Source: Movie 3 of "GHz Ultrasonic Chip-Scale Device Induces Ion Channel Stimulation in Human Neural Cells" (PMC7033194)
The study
The authors place human SH-SY5Y neuroblastoma cells, given retinoic acid for 48 h to make them more neuron-like, over a silicon chip whose aluminium nitride transducers send 1.47 GHz ultrasound into a thin liquid layer, and record calcium signals.

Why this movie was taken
It is a control. Cells loaded with the calcium dye Fluo-8 AM (grey, brighter when intracellular calcium rises) were then incubated for 1 h with 200 µM gentamicin, used to block mechanically gated and voltage-gated calcium channels. One panel inside a plain grey border shows a selected region with a few cells, raw and unprocessed; a label at top left gives the stimulus period (Prestimulus, during, Poststimulus). Ultrasound is continuous for 20 s; the paper gives 0.3 W/cm² for gentamicin trials. Widefield, 10X objective, about 45 frames per second, played at 8X speed with about 20 s of prestimulus. No clock or scale bar is visible.

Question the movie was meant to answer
How does calcium dye brightness in gentamicin-treated cells compare before, during and after ultrasound?

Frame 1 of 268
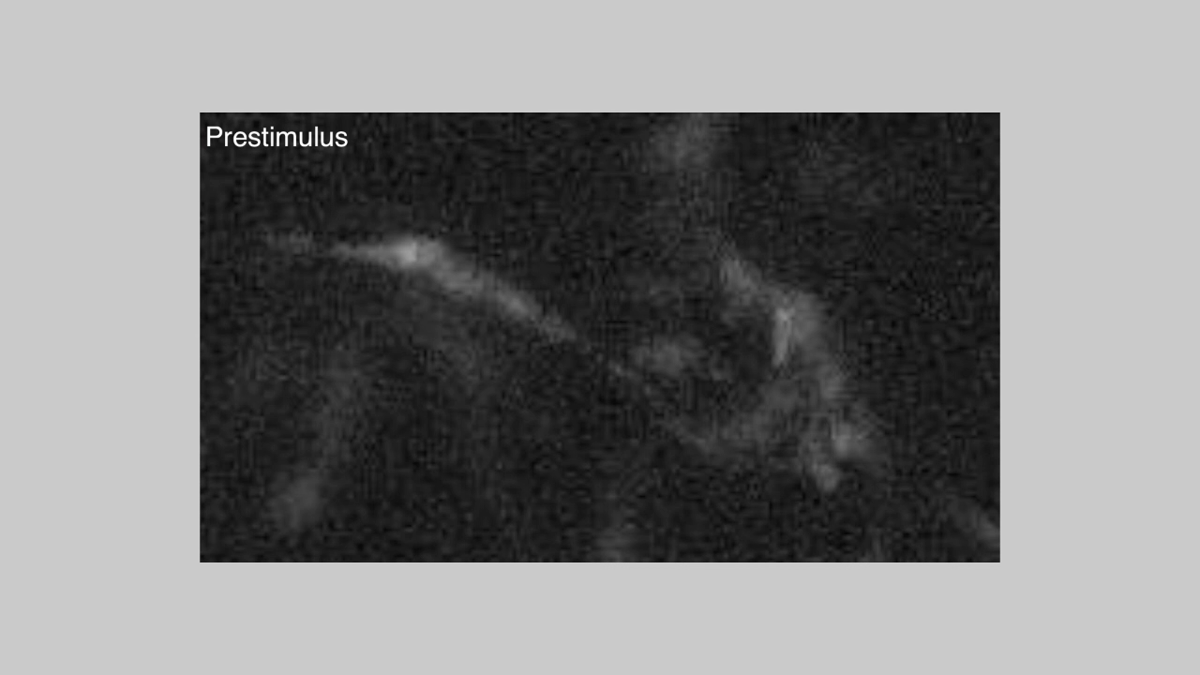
These SH-SY5Y cells are at rest before ultrasound, holding cytosolic calcium low while gentamicin sits on the channels that would normally let it in. In cells generally, pumps and exchangers keep free cytosolic calcium near 100 nM against a roughly ten-thousand-fold gradient across the plasma membrane, with another store in the ER. Opening even a few channels therefore raises calcium quickly, and Fluo-8, trapped inside after esterases cleave its AM group, would brighten as it binds the ion.

Retinoic acid has pushed at least one cell toward a neuron-like form: a spindle-shaped body tapers into thin processes at both ends, one reaching toward a neighbouring group of cells. Its signal is dim and strongest at one part of the body, probably because more dye-filled cytoplasm lies there; a single-wavelength dye cannot separate thickness or loading from calcium. Fainter, blurred cells probably lie out of focus or hold less dye.

Ultrasound may push or stretch the membrane through radiation force or streaming, or warm it slightly. If calcium normally enters through mechanically or voltage-gated channels, gentamicin should blunt the rise; a persisting rise would suggest incomplete block, another entry route or store release. One frame sets only the starting level, not its stability.

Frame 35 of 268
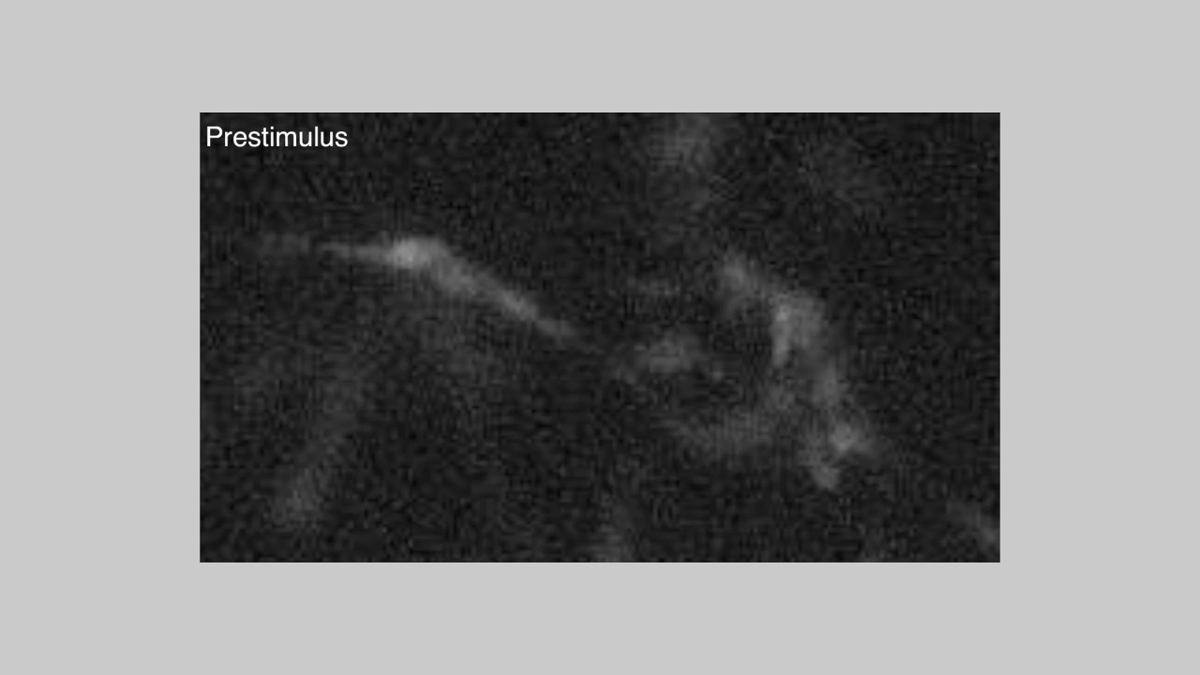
The cells show no calcium activity through this part of the prestimulus period, so leak and removal appear balanced, while Fluo-8 itself fades slowly. The spindle-shaped cell and the neighbouring group each lose about 3 to 4% of their brightness, smoothly and together, and no cell flashes or passes a wave to another. The thin process toward the group fades in and out only because its signal lies near the noise, so this is not evidence of calcium pulses or retraction.

A parallel loss in separate cells, and in blurred cells out of focus, fits bleaching, dye export or falling illumination better than calcium falling everywhere in step; other cells are known to export Fluo-8 through organic anion transporters (PMC4078004). The quiet could reflect gentamicin suppressing spontaneous entry, but retinoic acid-treated SH-SY5Y cells may be just as quiet without it. Small or very local calcium changes could also be lost in such dim signal. The baseline is therefore a gentle downward slope, against which a clear rise should still stand out.

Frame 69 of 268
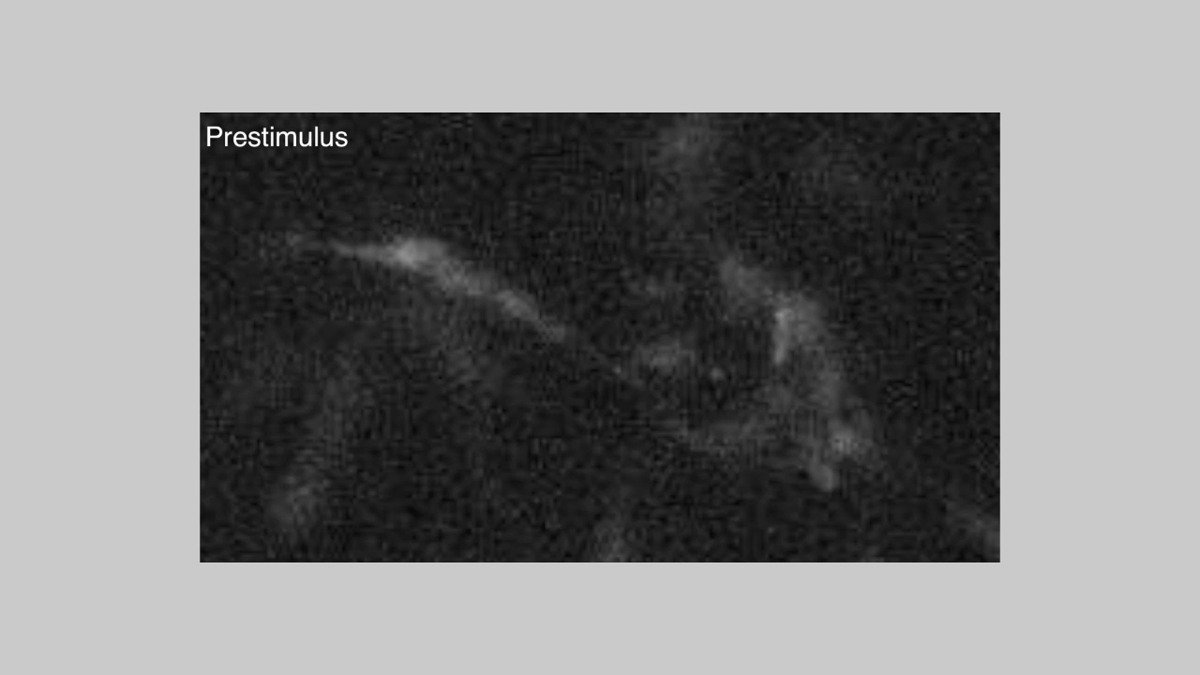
The cells remain without calcium events, still before ultrasound, but Fluo-8 goes on fading in the spindle-shaped cell and the neighbouring group, to roughly 88 to 90% of the starting brightness. Part of this loss comes as a quicker dip of about 4 to 5% over a few seconds midway through the interval, in step in both. A calcium fall would need cells at different places to lower calcium simultaneously, so a small change in lamp or focus is more likely, on top of bleaching or dye export. No cell flashes, climbs or passes on a signal.

The thin process toward the group reappears along the same path whenever its signal clears the noise, which supports the earlier reading that it is intact rather than retracting. A tiny spot beside the group also comes and goes in one place. It is probably a small dye-filled structure near the detection limit, though a very local calcium event cannot be excluded.

The longer quiet period shows little spontaneous activity that could be mistaken for an ultrasound response, but the baseline is a falling one, so later brightness has to be compared with that fade. It does not yet test gentamicin's block.

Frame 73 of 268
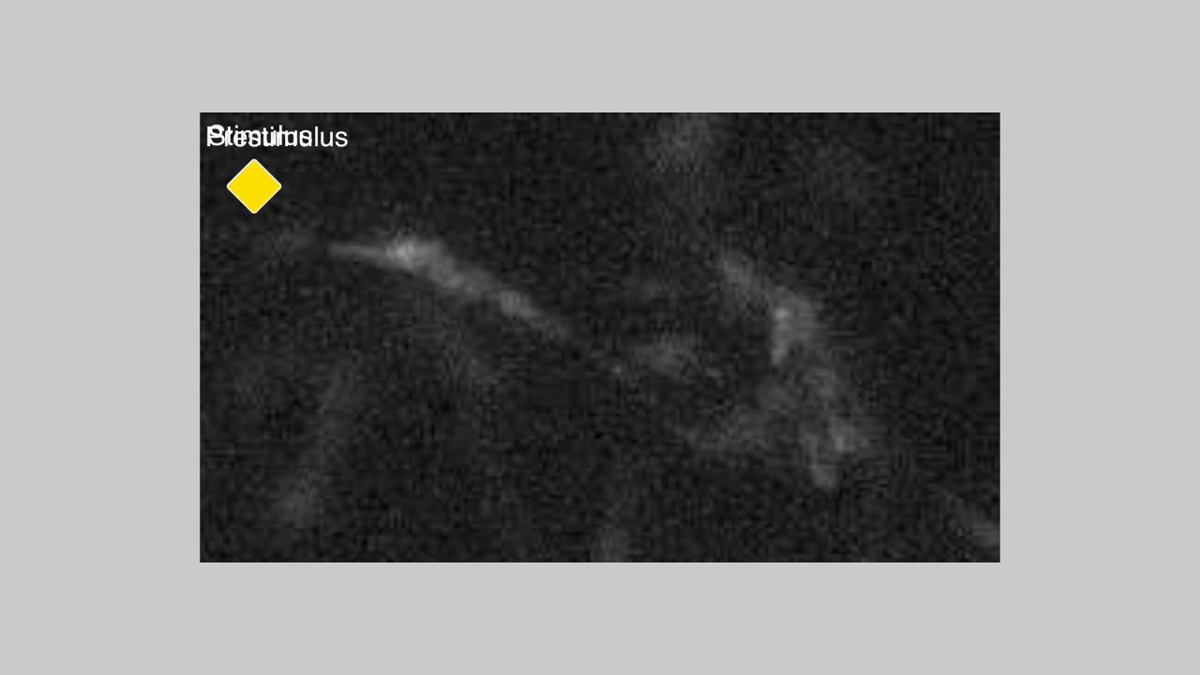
Ultrasound is just switching on, and the cells have not yet visibly responded: Fluo-8 in the spindle-shaped cell and the neighbouring group stays on its slow fade, with no jump in either direction. The prestimulus and stimulus labels overlap, so this frame marks the changeover. If the preceding frames hold 20 to 30 s of baseline, each spans roughly 0.3 to 0.4 s, and the cells have had at most a fraction of a second of exposure.

That is too short to credit gentamicin with a block. In mouse cortical neurons under focused ultrasound, the calcium signal began about 200 ms after onset and took up to about 1.7 s to peak (PMC8789820), because entering calcium must build up past buffers and pumps; this dim signal may need longer to clear the noise. Store release, or effects of gradual warming, would probably come later still. The cell body and processes also keep their position and outline, so the onset causes no visible displacement, although membrane strain at a nanometre scale would be invisible here. The coming seconds are the real test.

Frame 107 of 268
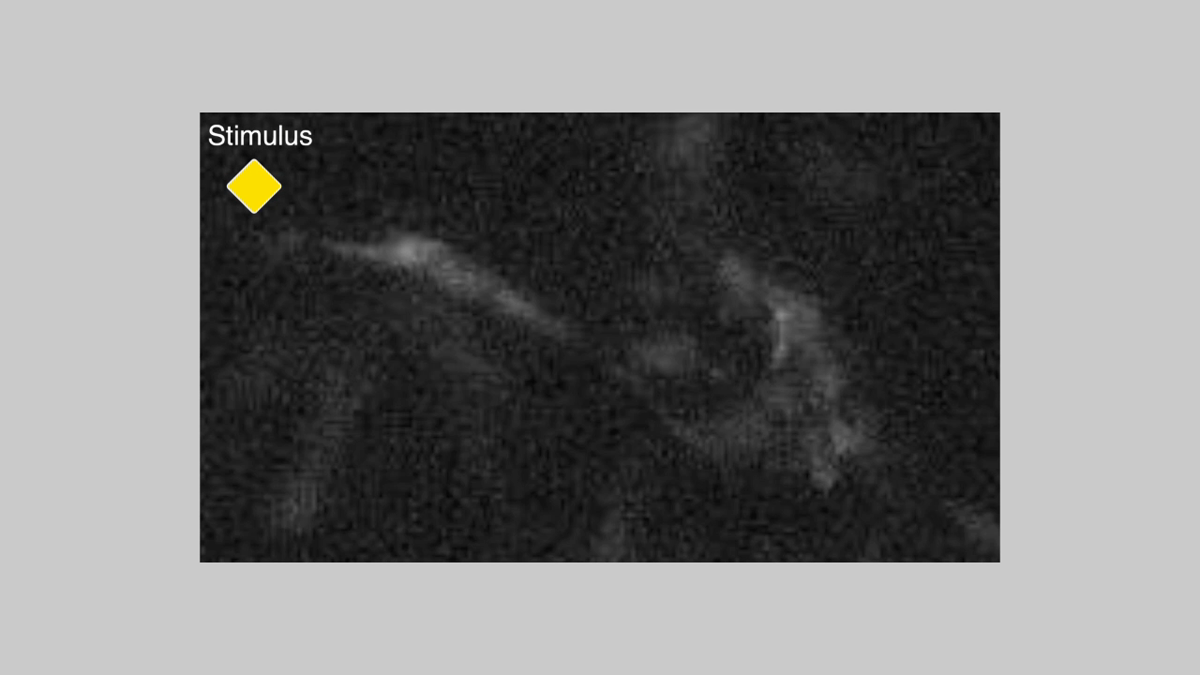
The cells are showing no calcium rise about 10 to 14 s into the ultrasound. Fluo-8 in the spindle-shaped cell and the neighbouring group simply continues its prestimulus fade, to about 85 to 86% of the starting brightness, with no flash, gradual climb or wave between cells.

Unlike at onset, there has now been time for channel-mediated entry to build up, so the quiet is meaningful. It fits gentamicin blocking mechanically and voltage-gated routes, with pumps clearing whatever still leaks in. The cells also show no sudden flooding with calcium or abrupt dye loss, which argues against large membrane tears; calcium entering through such tears would probably bypass a channel blocker. Large store release is equally unsupported.

One very faint patch does brighten, where thin processes leave the far end of the group. It adds only a few per cent of the group's own brightness. It may be a process or dye-filled fragment shifting into view, or a small local calcium rise; one dye cannot tell these apart.

These few cells might not have responded even without the drug, and a slow rise that happened to match the fade would be hidden.

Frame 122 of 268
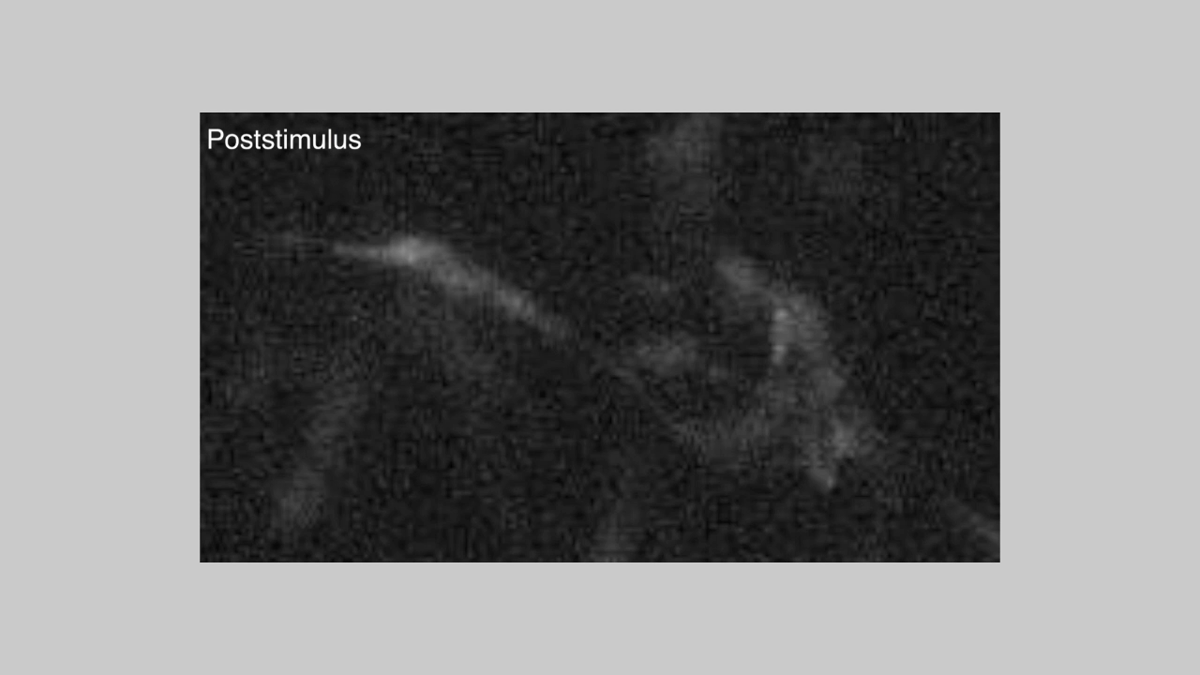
The cells have now come through the rest of the ultrasound without a calcium rise, and they show no immediate response as it switches off. Fluo-8 in the spindle-shaped cell and the neighbouring group keeps to its slow fade, at about 83 to 85% of the starting brightness, with no bend, late climb or spread between cells. Sustained entry that outpaced the pumps would probably have lifted the signal above that slope by now, so fast, large calcium loading looks less likely. This still fits gentamicin's block, but also cells that would not have responded anyway.

The faint patch at the far end of the group strengthens through these last seconds, to roughly twice its very dim prestimulus level. It also sits slightly farther from the group than before, which suits a moving process or fragment, perhaps pushed by streaming, at least as well as local calcium.

Switch-off adds a small test. If warming had been dimming the dye enough to hide a calcium rise, cooling might unmask it as brightening; none is visible in the cell bodies yet, though cooling and any delayed store release may need longer. The cell bodies do not visibly shift as the acoustic force ends.

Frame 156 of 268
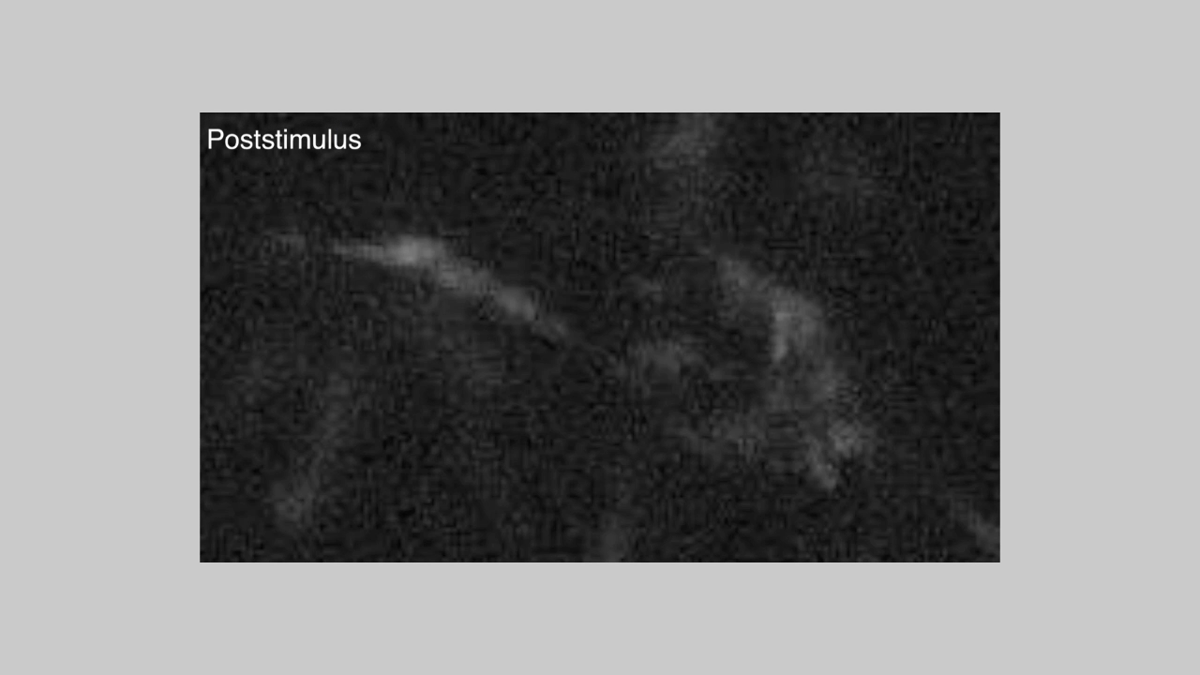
The cells show no delayed calcium rise for roughly 10 to 14 s after the ultrasound ends. Fluo-8 in the spindle-shaped cell and the neighbouring group shows no flash or spread between cells, and keeps fading, to about 80% of the starting brightness. The fainter processes and group at the end are part of this shared fade, so they do not show processes retracting, and they need not mean calcium is falling.

This wait strengthens the earlier switch-off test. A thin liquid layer on a silicon chip would probably have lost most of any heat by now, yet no calcium signal is unmasked as brightening, so warming looks less likely to have hidden a large rise. Delayed store release also gains no support so far. The faint patch beside the group weakens again and lies a little farther out along the processes. A calcium transient can also fade, but a change of place is easier to explain by movement of something that holds dye.

The spindle-shaped cell keeps its outline, and its dye is lost no faster than elsewhere, so it shows no sign of gross injury. Gentamicin block remains a fitting explanation, but cells that never respond would look the same.

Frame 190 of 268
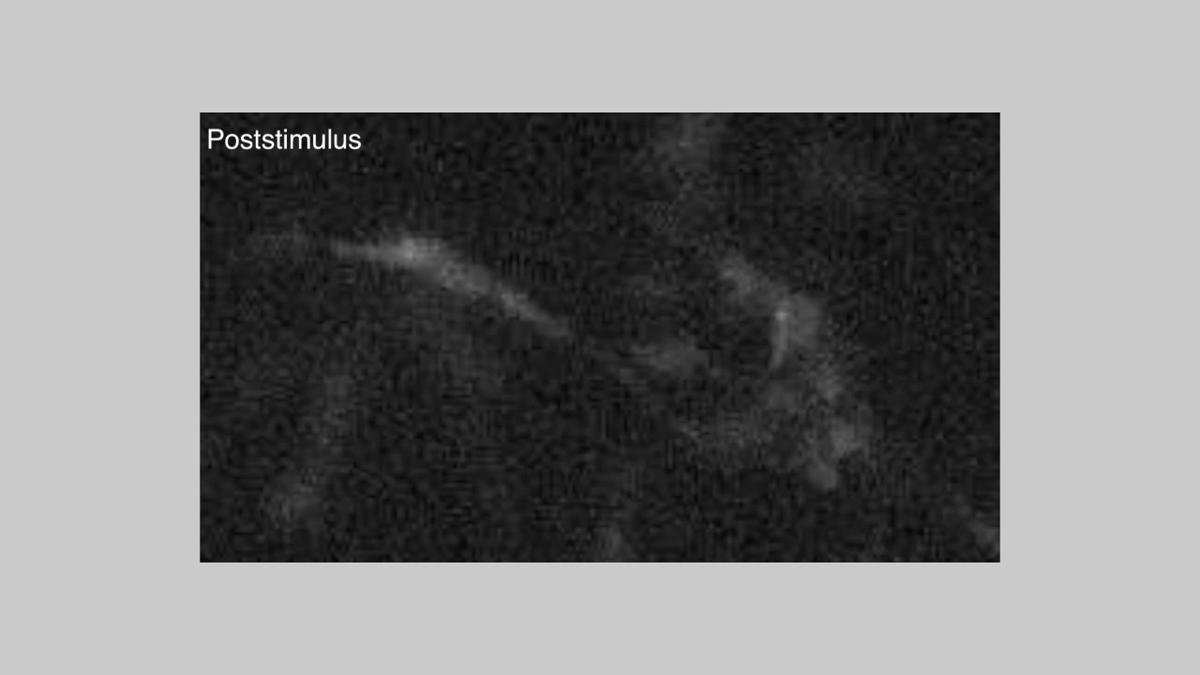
The cells still show no calcium rise roughly 20 to 28 s after ultrasound ends, at least as long as the stimulus itself. Fluo-8 in the spindle-shaped cell and the neighbouring group shows no delayed climb, flash or spread, only the same slow fade, now to about 77 to 79% of the starting brightness. A narrow bright strip within the group looks sharper at some moments, but it keeps its place and fades in proportion with the cells around it. It is probably a thin process or cell edge holding more dye, not a local calcium event.

The longer wait makes slow consequences less likely, such as large delayed store release or store-operated entry, or injury that gradually overwhelms the pumps. The spindle-shaped cell also keeps its tapering processes, with no beading or rounding of the kind that calcium overload often causes. This adds evidence that the exposure was tolerated, but says little more about gentamicin: blocked channels and channels never opened by ultrasound would both leave the cells this quiet.

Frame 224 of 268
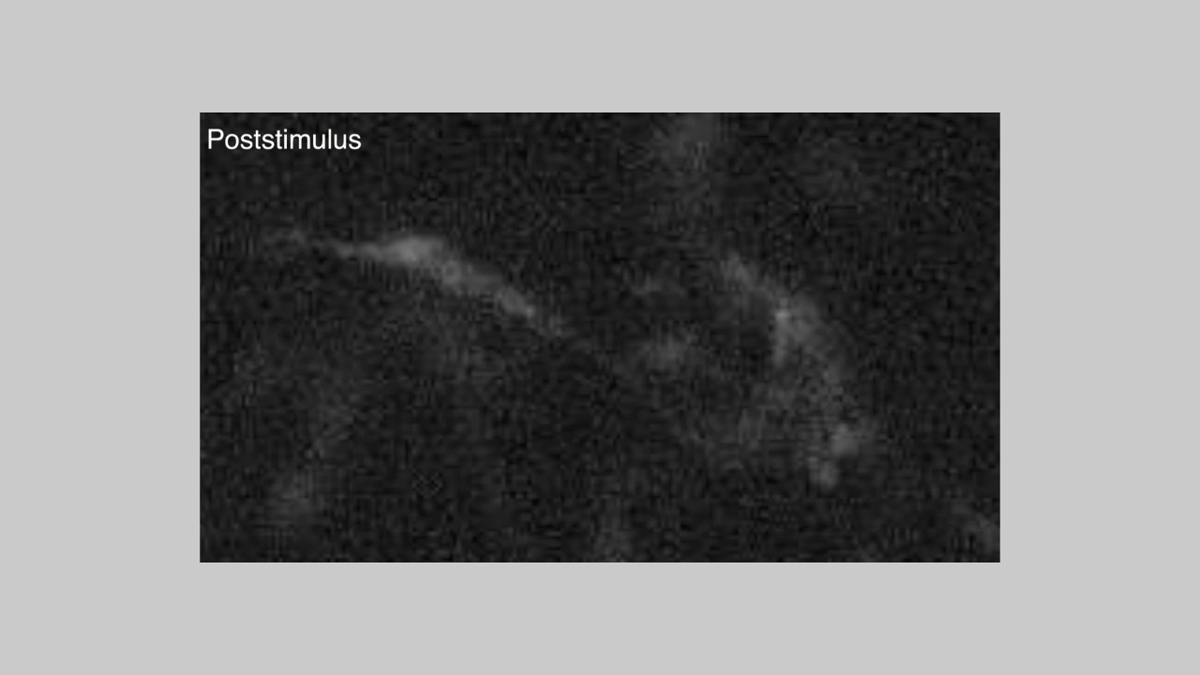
The cells still show no delayed calcium rise, flash or spread roughly 28 to 42 s after ultrasound ends, in either the spindle-shaped cell or the neighbouring group. Fluo-8 in both has faded further, to about 74 to 77% of the starting brightness. The spindle cell's outer process can look clearer in single frames, but averaged over time it also dims across the movie, so this does not show growth or a local calcium rise.

The fade is similar in cell bodies, thin processes and out-of-focus cells, and its slope did not change when ultrasound came on or went off. It therefore probably reports bleaching, dye export or illumination rather than active calcium clearance. Without an earlier rise, there is also no recovery to interpret: pumps and exchangers are probably just continuing to balance the resting leak. The intact processes still argue against gross injury. However, nothing here shows that these particular cells and their dye could report a calcium rise. A calcium ionophore at the end, or matched cells without gentamicin, would help separate channel block from unresponsive cells or weak dye sensitivity.

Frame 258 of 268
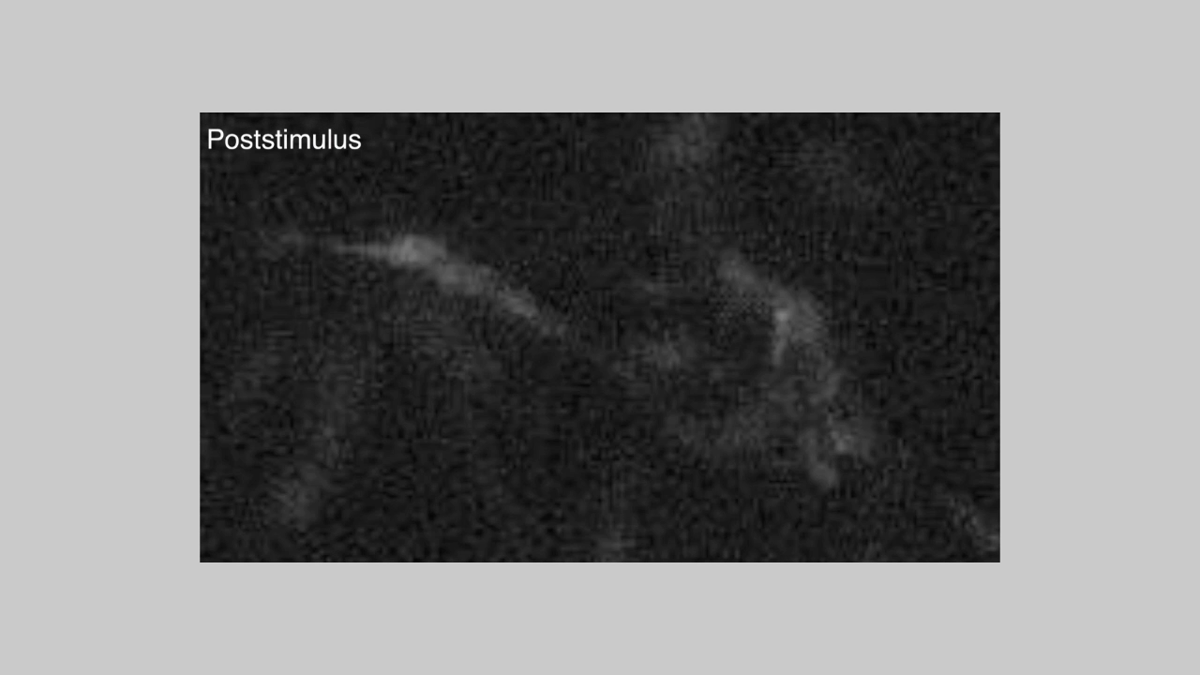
The cells show no calcium rise through to almost the end of the recording, roughly 40 to 55 s after ultrasound. The narrow bright strip and both of the spindle cell's processes keep their places, and Fluo-8 in that cell and the neighbouring group has faded to about 72 to 75% of its starting brightness. Allowing for that fade, these gentamicin-treated cells show no rise above a per cent or so in the whole group or the spindle cell's brightest part during or after ultrasound; dimmer parts are less well limited.

Companion recordings whose captions do not mention gentamicin show a few cells more than doubling their signal, some only tens of seconds after the stimulus, so this wait covers that kind of delay. If those cells are otherwise comparable, the likely reading is that ultrasound normally starts calcium entry through a gentamicin-sensitive route. The drug could not name the channel. Mechanically gated channels might admit calcium directly, or depolarise the membrane enough to open voltage-gated ones, and SH-SY5Y cells carry functional L- and N-type channels (PMC3607609); blocking either step could give this quiet.

